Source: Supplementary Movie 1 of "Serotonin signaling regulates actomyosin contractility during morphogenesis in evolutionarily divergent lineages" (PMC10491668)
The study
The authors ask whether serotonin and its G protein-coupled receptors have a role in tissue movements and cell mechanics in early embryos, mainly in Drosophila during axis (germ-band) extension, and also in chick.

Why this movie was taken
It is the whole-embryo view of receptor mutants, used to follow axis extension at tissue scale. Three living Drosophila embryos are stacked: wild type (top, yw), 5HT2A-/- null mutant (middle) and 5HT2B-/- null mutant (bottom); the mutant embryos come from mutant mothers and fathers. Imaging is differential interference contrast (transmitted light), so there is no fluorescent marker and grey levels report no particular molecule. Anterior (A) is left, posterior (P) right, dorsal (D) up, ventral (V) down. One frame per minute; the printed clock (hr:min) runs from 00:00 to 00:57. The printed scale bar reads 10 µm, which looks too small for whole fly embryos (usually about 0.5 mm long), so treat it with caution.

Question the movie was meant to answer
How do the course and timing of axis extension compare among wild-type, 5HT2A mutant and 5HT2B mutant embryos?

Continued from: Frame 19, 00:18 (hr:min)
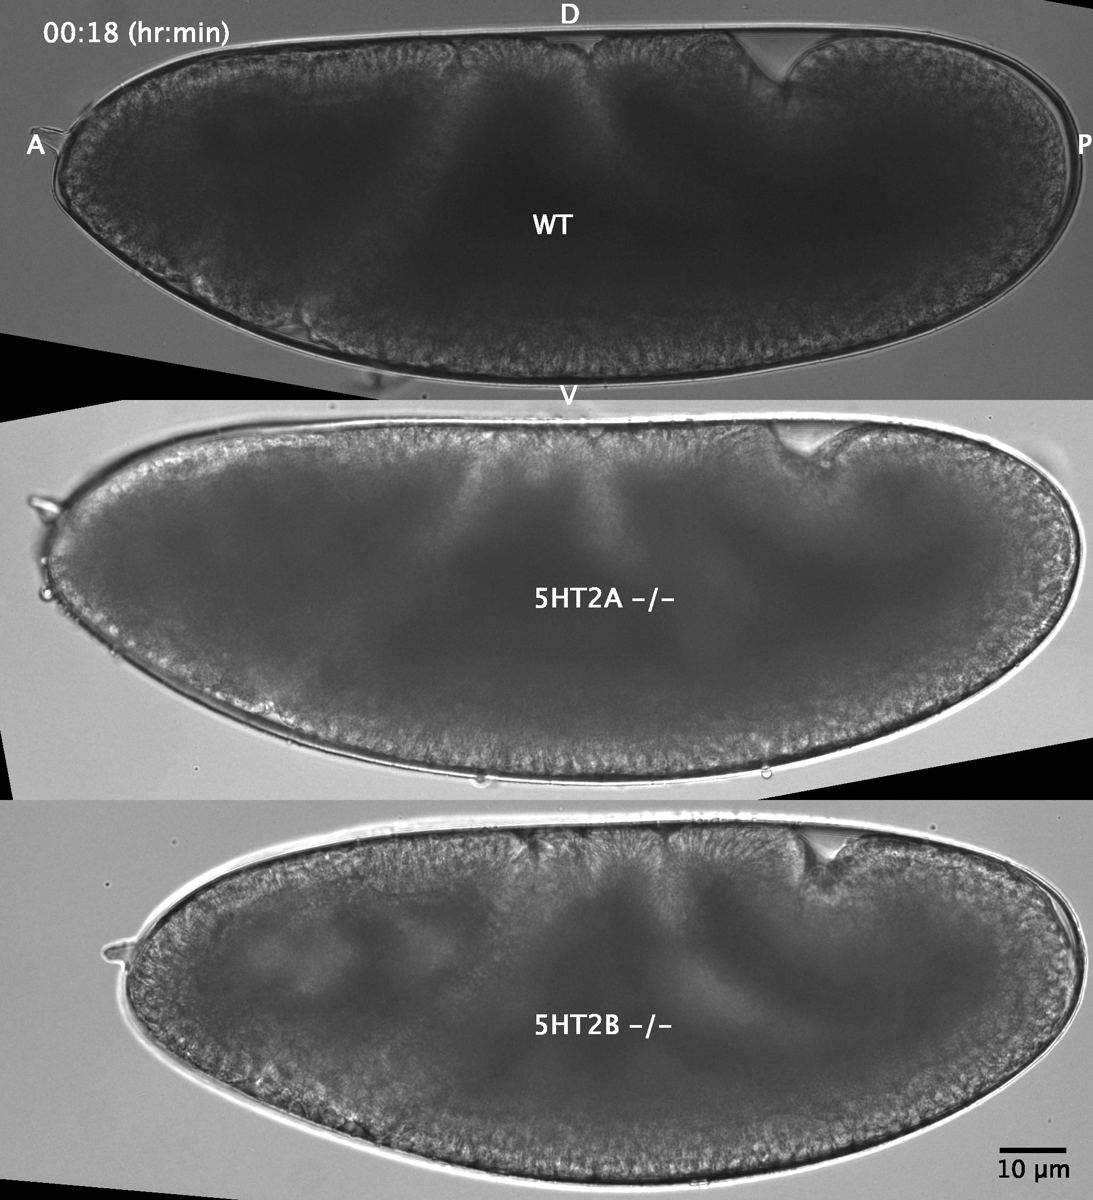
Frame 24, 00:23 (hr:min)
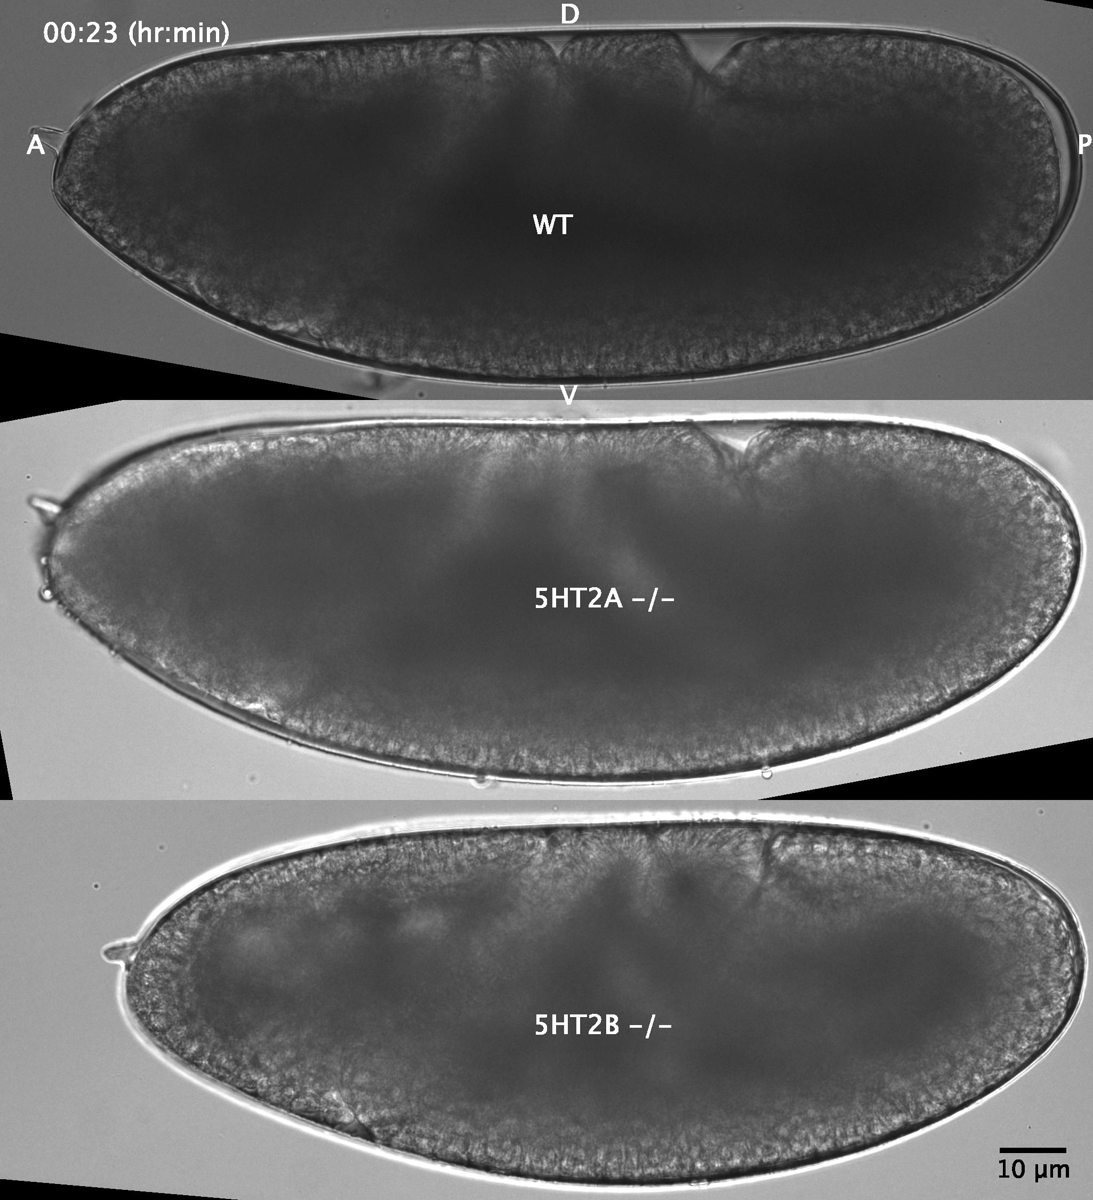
The advancing germ band keeps carrying the midgut opening forward, and 5HT2A-/- remains the fastest embryo. Its anterior lip travels somewhat further than wild type's and nearly reaches the same relative position along the egg.

In 5HT2B-/-, the anterior lip advances only about three fifths as far as in wild type, but the rear rim moves nearly as far as wild type's, closing the pocket into a steep slit. The tissue just behind the slit slides forward at least as fast as in wild type, and the ventral trunk streams at about four fifths of wild-type speed. My earlier slow-extension reading relied on the front lip, so it probably overstated the germ-band deficit here. The dorsal epithelium ahead of the slit shifts toward the head at only about a third of wild-type speed, so it seems to yield less, or the midgut internalises early. Rounded cells now stand out behind this slit, possibly entering mitosis, which would fit an older embryo.

Wild-type tissue draws away from the vitelline membrane at the posterior pole, and its cephalic furrow band fades, probably as it partly unfolds. The 5HT2A-/- dorsal fold persists, its band reaching deep into the yolk.

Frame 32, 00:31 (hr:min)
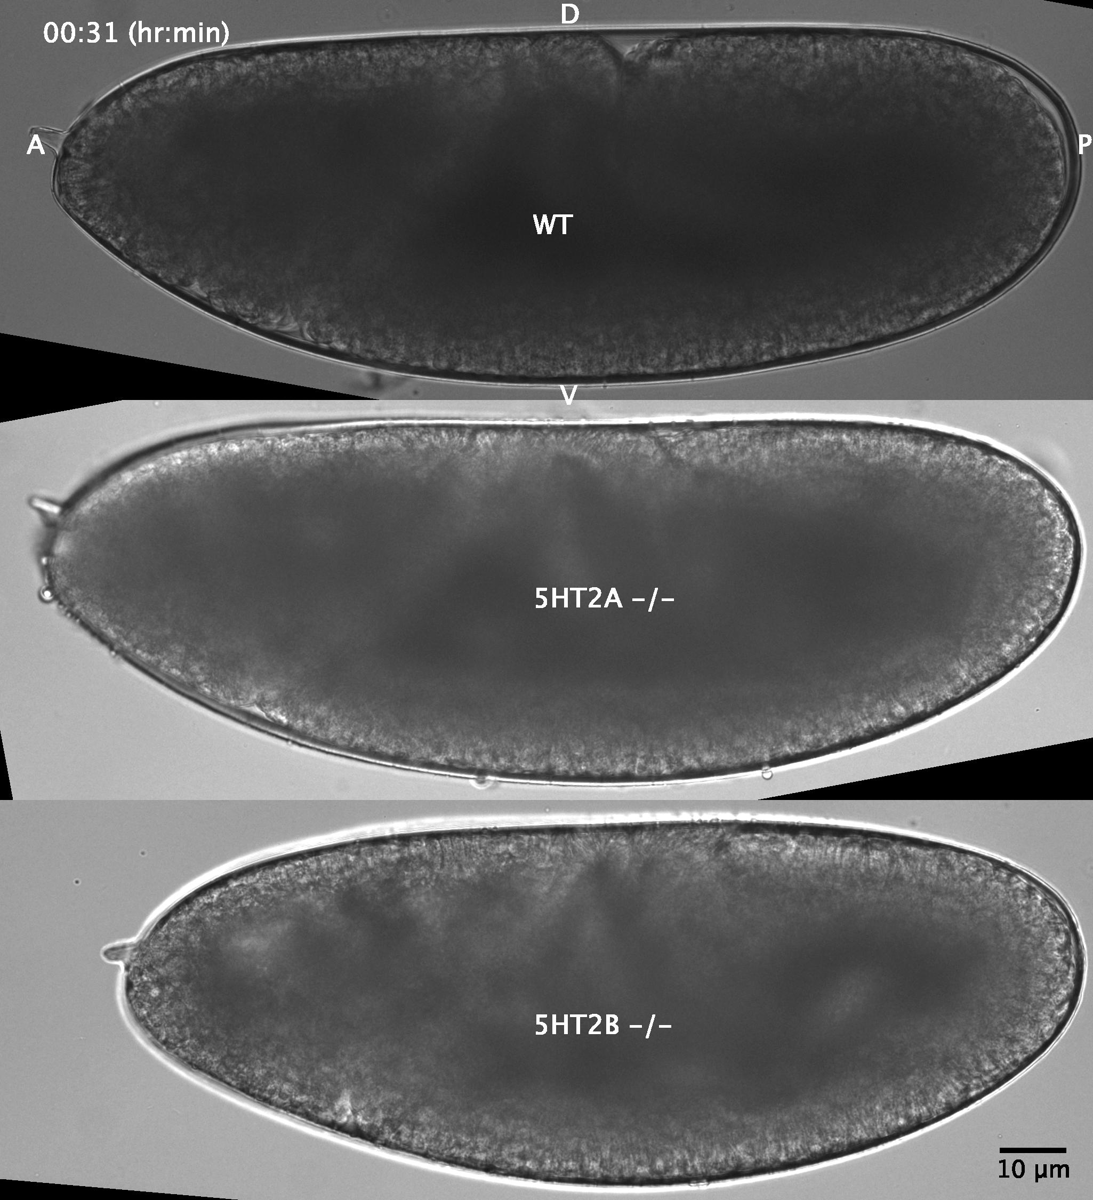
Germ-band extension is passing from its fast phase to a slower one, and wild type makes the sharpest change. Around 00:27 its ventral trunk cells slow from about 1.4 to 0.6% of egg length per minute. Its midgut opening, which made most of its advance before then, now only creeps forward. Wild-type embryos are known to make this shift as intercalation wanes.

Both mutants slow more gently, and by the end of the interval their trunk cells still stream at about 0.9–1% of egg length per minute, faster than wild type. An older 5HT2B-/- embryo that had entered the slow phase sooner would do the opposite, so age is a poor explanation for its lag; slower but prolonged extension fits better.

Wild type's opening still travels furthest over the whole interval. The 5HT2A-/- opening covers somewhat less ground while its pocket closes to a slit, leaving it a few per cent of egg length short of wild type. The opening in 5HT2B-/- moves only about half as far as wild type's, now as one closed slit; since its trunk keeps flowing, the slow point is at the front, where the pocket meets the dorsal epithelium.

The wild-type dorsal fold flattens away, and the mutants' fold bands fade, so these transient dorsal folds are relaxing in all three.

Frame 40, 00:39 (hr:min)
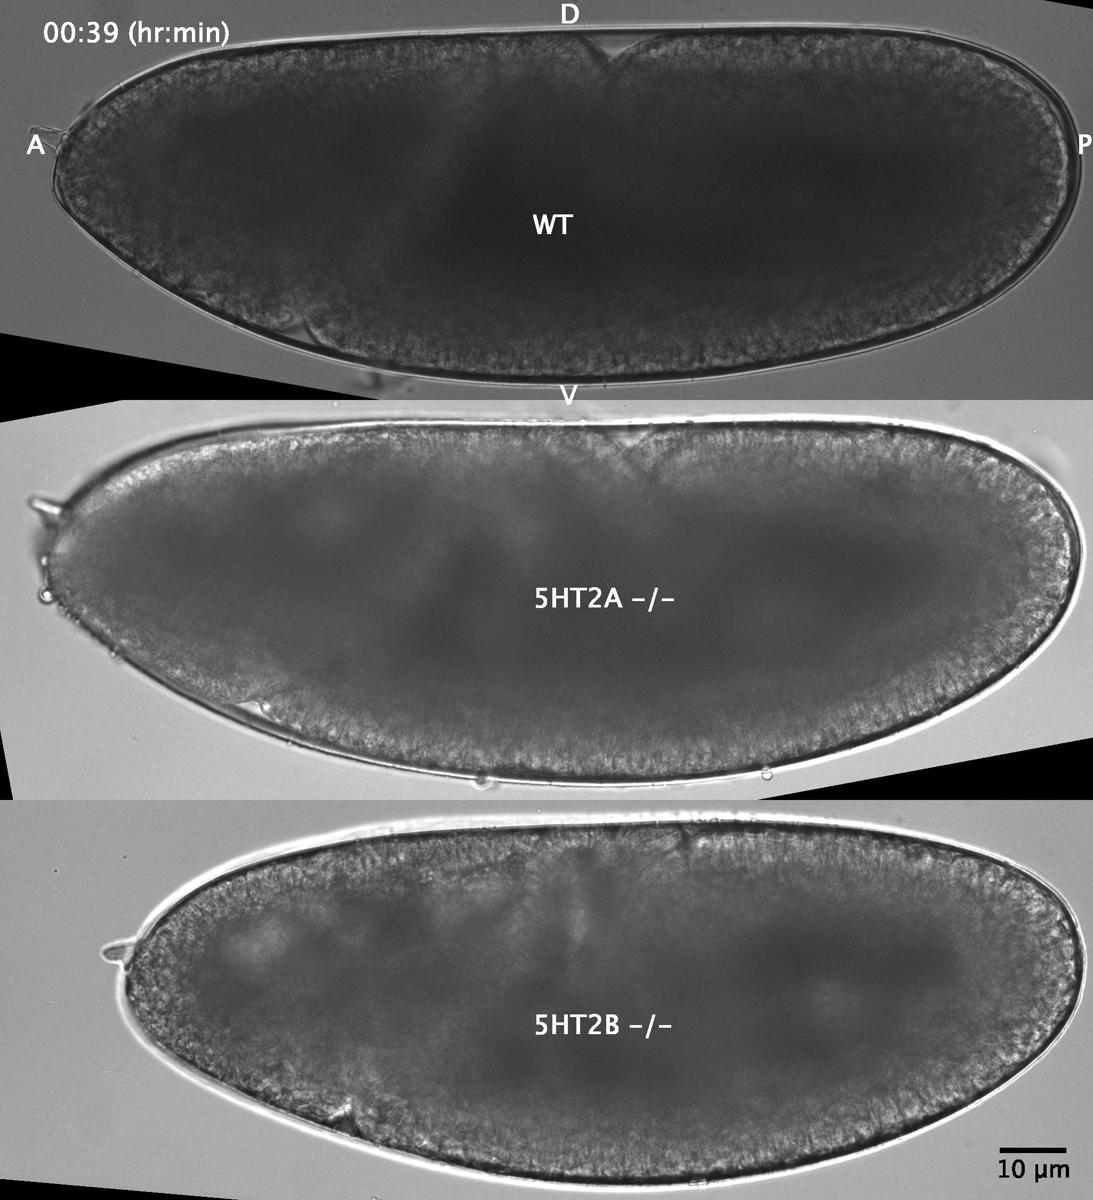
The germ band is still extending slowly in all three embryos, but the order of the openings has reversed. Both mutants' midgut openings creep steadily toward the head, each covering about 4% of egg length, while wild type's moves about half as far. Wild type, already furthest forward, now has a nearly stalled opening, but its germ band has not stopped: trunk cells still stream at about 0.5% of egg length per minute, and dorsal tissue behind the opening slides forward faster than the opening itself. The excess is probably carried over the rear rim into the pocket or taken up as the tissue shortens.

The mutant trunks still flow faster than wild type's. The 5HT2A-/- trunk even quickens slightly, to nearly 1% of egg length per minute, while 5HT2B-/- is gradually slowing. Extension therefore looks prolonged in both. The 5HT2A-/- opening is now only about 2% of egg length short of wild type, whereas 5HT2B-/- remains about 6% short.

The 5HT2A-/- slit reopens into a V-shaped notch like wild type's, perhaps because the dorsal tissue ahead is being drawn inward or its tension has changed.

On the ventral side of the head-trunk boundary, a cleft opens or sharpens in each embryo, and in wild type it lies in line with the oblique band crossing the yolk. The cephalic furrow therefore seems to persist or reopen ventrally even while the dorsal folds relax.

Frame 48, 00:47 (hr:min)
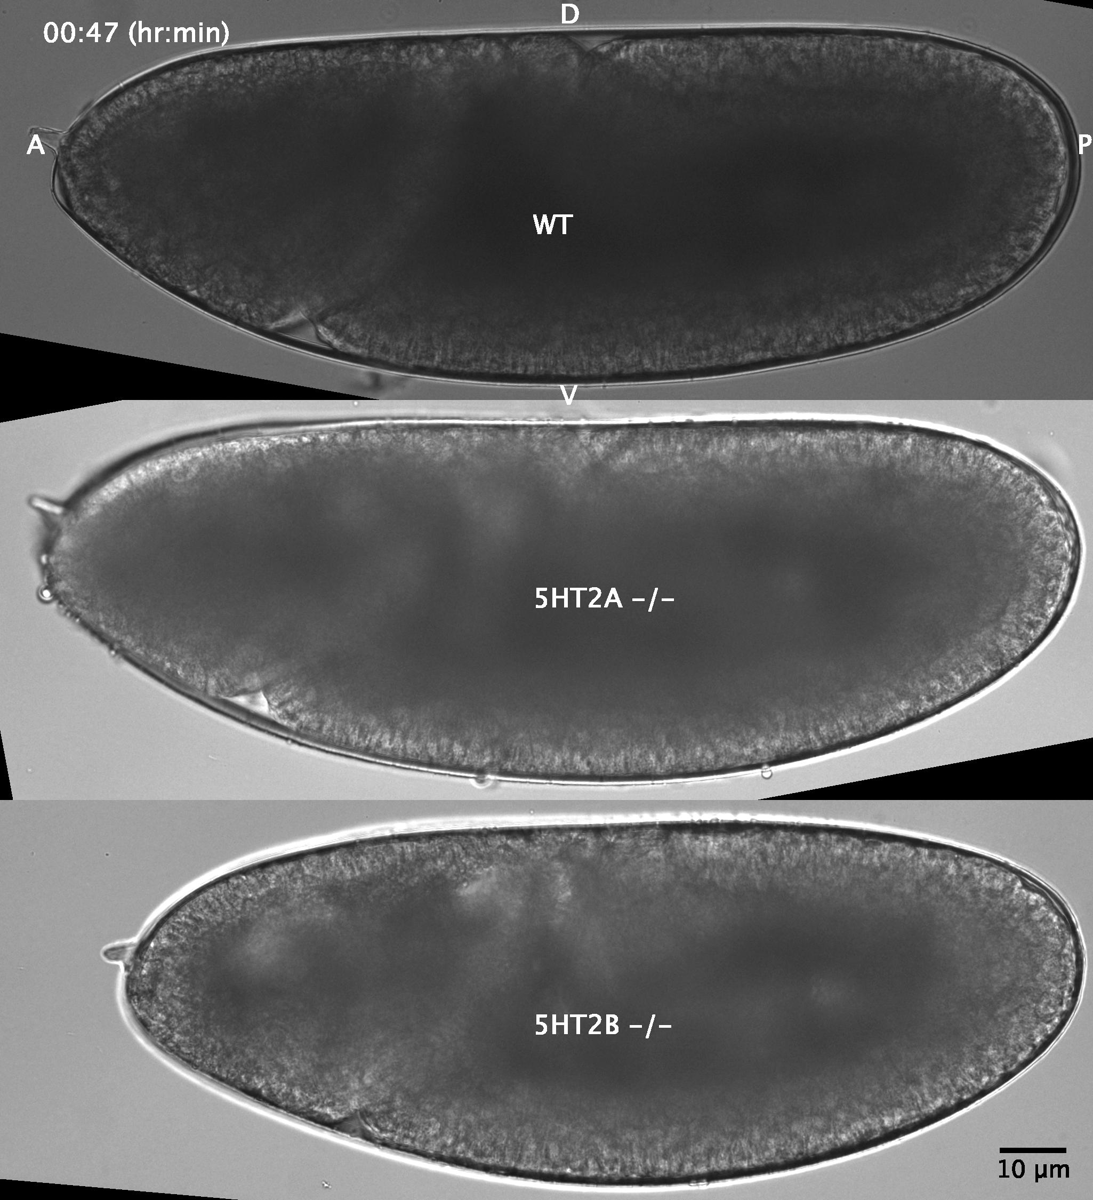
The germ band is still extending slowly, and 5HT2A-/- now has the most movement left. Its trunk cells stream at about 1% of egg length per minute, twice the wild-type rate. Its midgut opening creeps steadily toward the head, covers roughly twice the wild-type distance, and reaches about the same relative position along the egg. 5HT2A-/- has therefore essentially made up its gap by extending for longer, and its final reach looks normal even though its timing does not.

5HT2B-/- does the opposite. Its trunk flow drops after about 00:39 to somewhat below wild type's, and its closed slit inches forward by only about 2% of egg length. It remains about 6% of egg length short of wild type, so only this embryo retains a lag, and it now seems to be losing the means to close it.

The opening narrows as it advances: the wild-type V becomes a shallow slit, and the 5HT2A-/- notch closes almost completely, so its earlier reopening was transient. The germ band is probably pressing against the folded dorsal tissue ahead, although the opening could also be leaving the focal plane.

Ventrally, the head-trunk cleft widens in wild type and 5HT2A-/- but flattens in 5HT2B-/-, perhaps reflecting different tissue tension or embryo age.

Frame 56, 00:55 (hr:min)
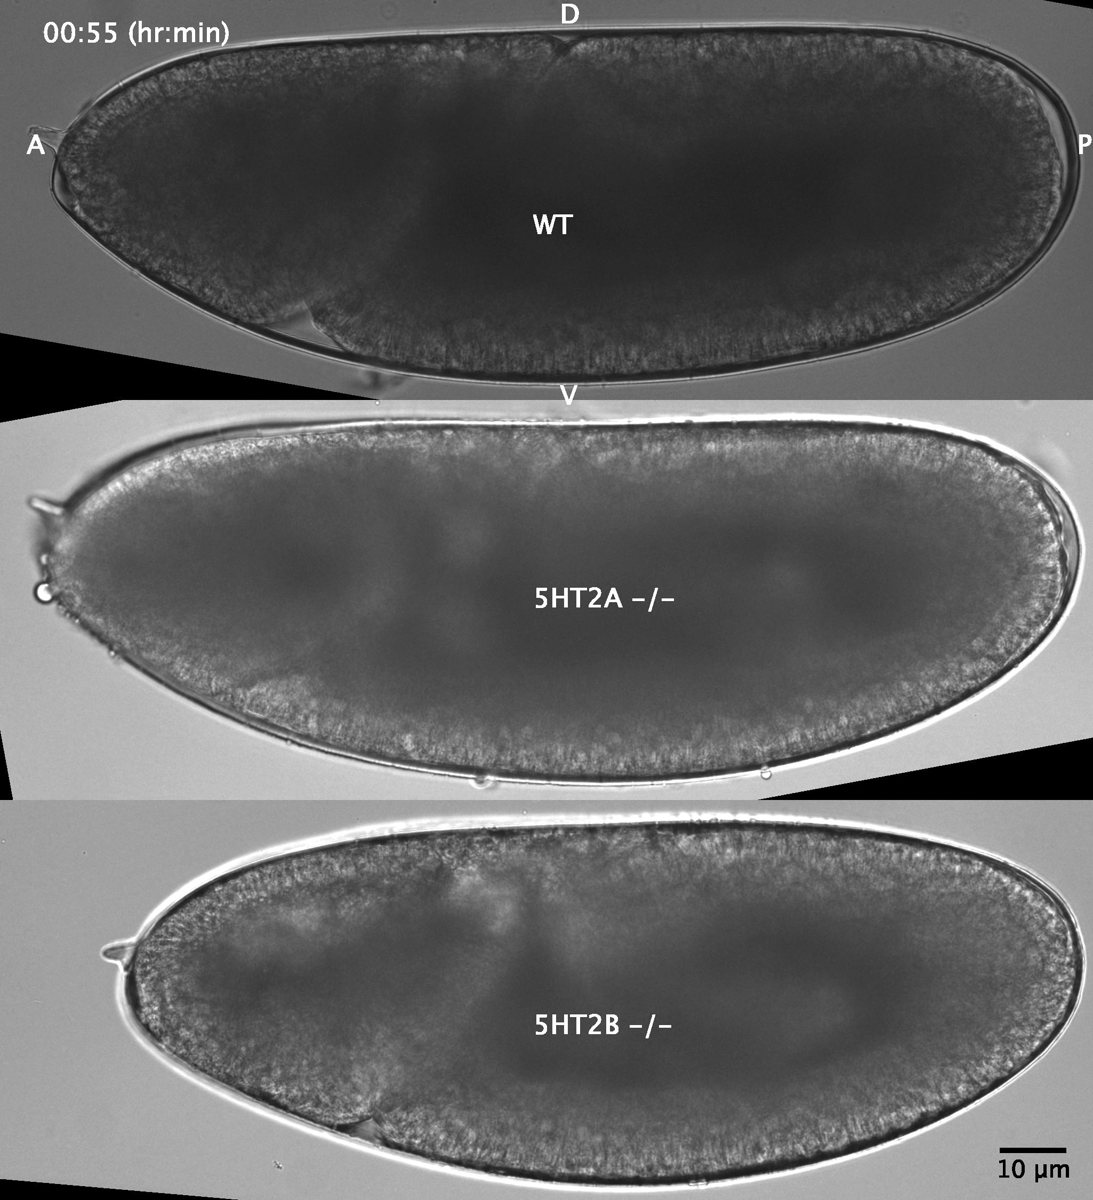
Germ-band extension is now in its slow tail in every embryo. The wild-type midgut opening still creeps headward and sharpens into a small V, while its trunk cells keep streaming at an unchanged 0.5% of egg length per minute. 5HT2A-/- makes its slow-down only now, its trunk flow falling from nearly 1% to about 0.5% of egg length per minute, roughly twenty minutes after wild type's sharp drop. Its opening closes to a faint seam close to the wild-type relative position. The 5HT2B-/- slit remains visible as a dark notch and moves little more than 1% of egg length; with its trunk nearly at rest, it stays about 6% short of wild type.

The epithelium is also changing how it presses against its shell. At the posterior pole, where the germ band bends round the egg, it draws away from the vitelline membrane in wild type and 5HT2A-/-, but stays closely apposed in 5HT2B-/-. Tension along the bent tissue is one possible cause, though cell-shape changes could also do this.

Ventrally, the 5HT2A-/- head-trunk cleft flattens and closes by about 00:54, the 5HT2B-/- cleft reopens into a small notch, and wild type's stays wide. The cleft is therefore transient, and its flattening in 5HT2B-/- at 00:47 should not be read as a lasting genotype difference.

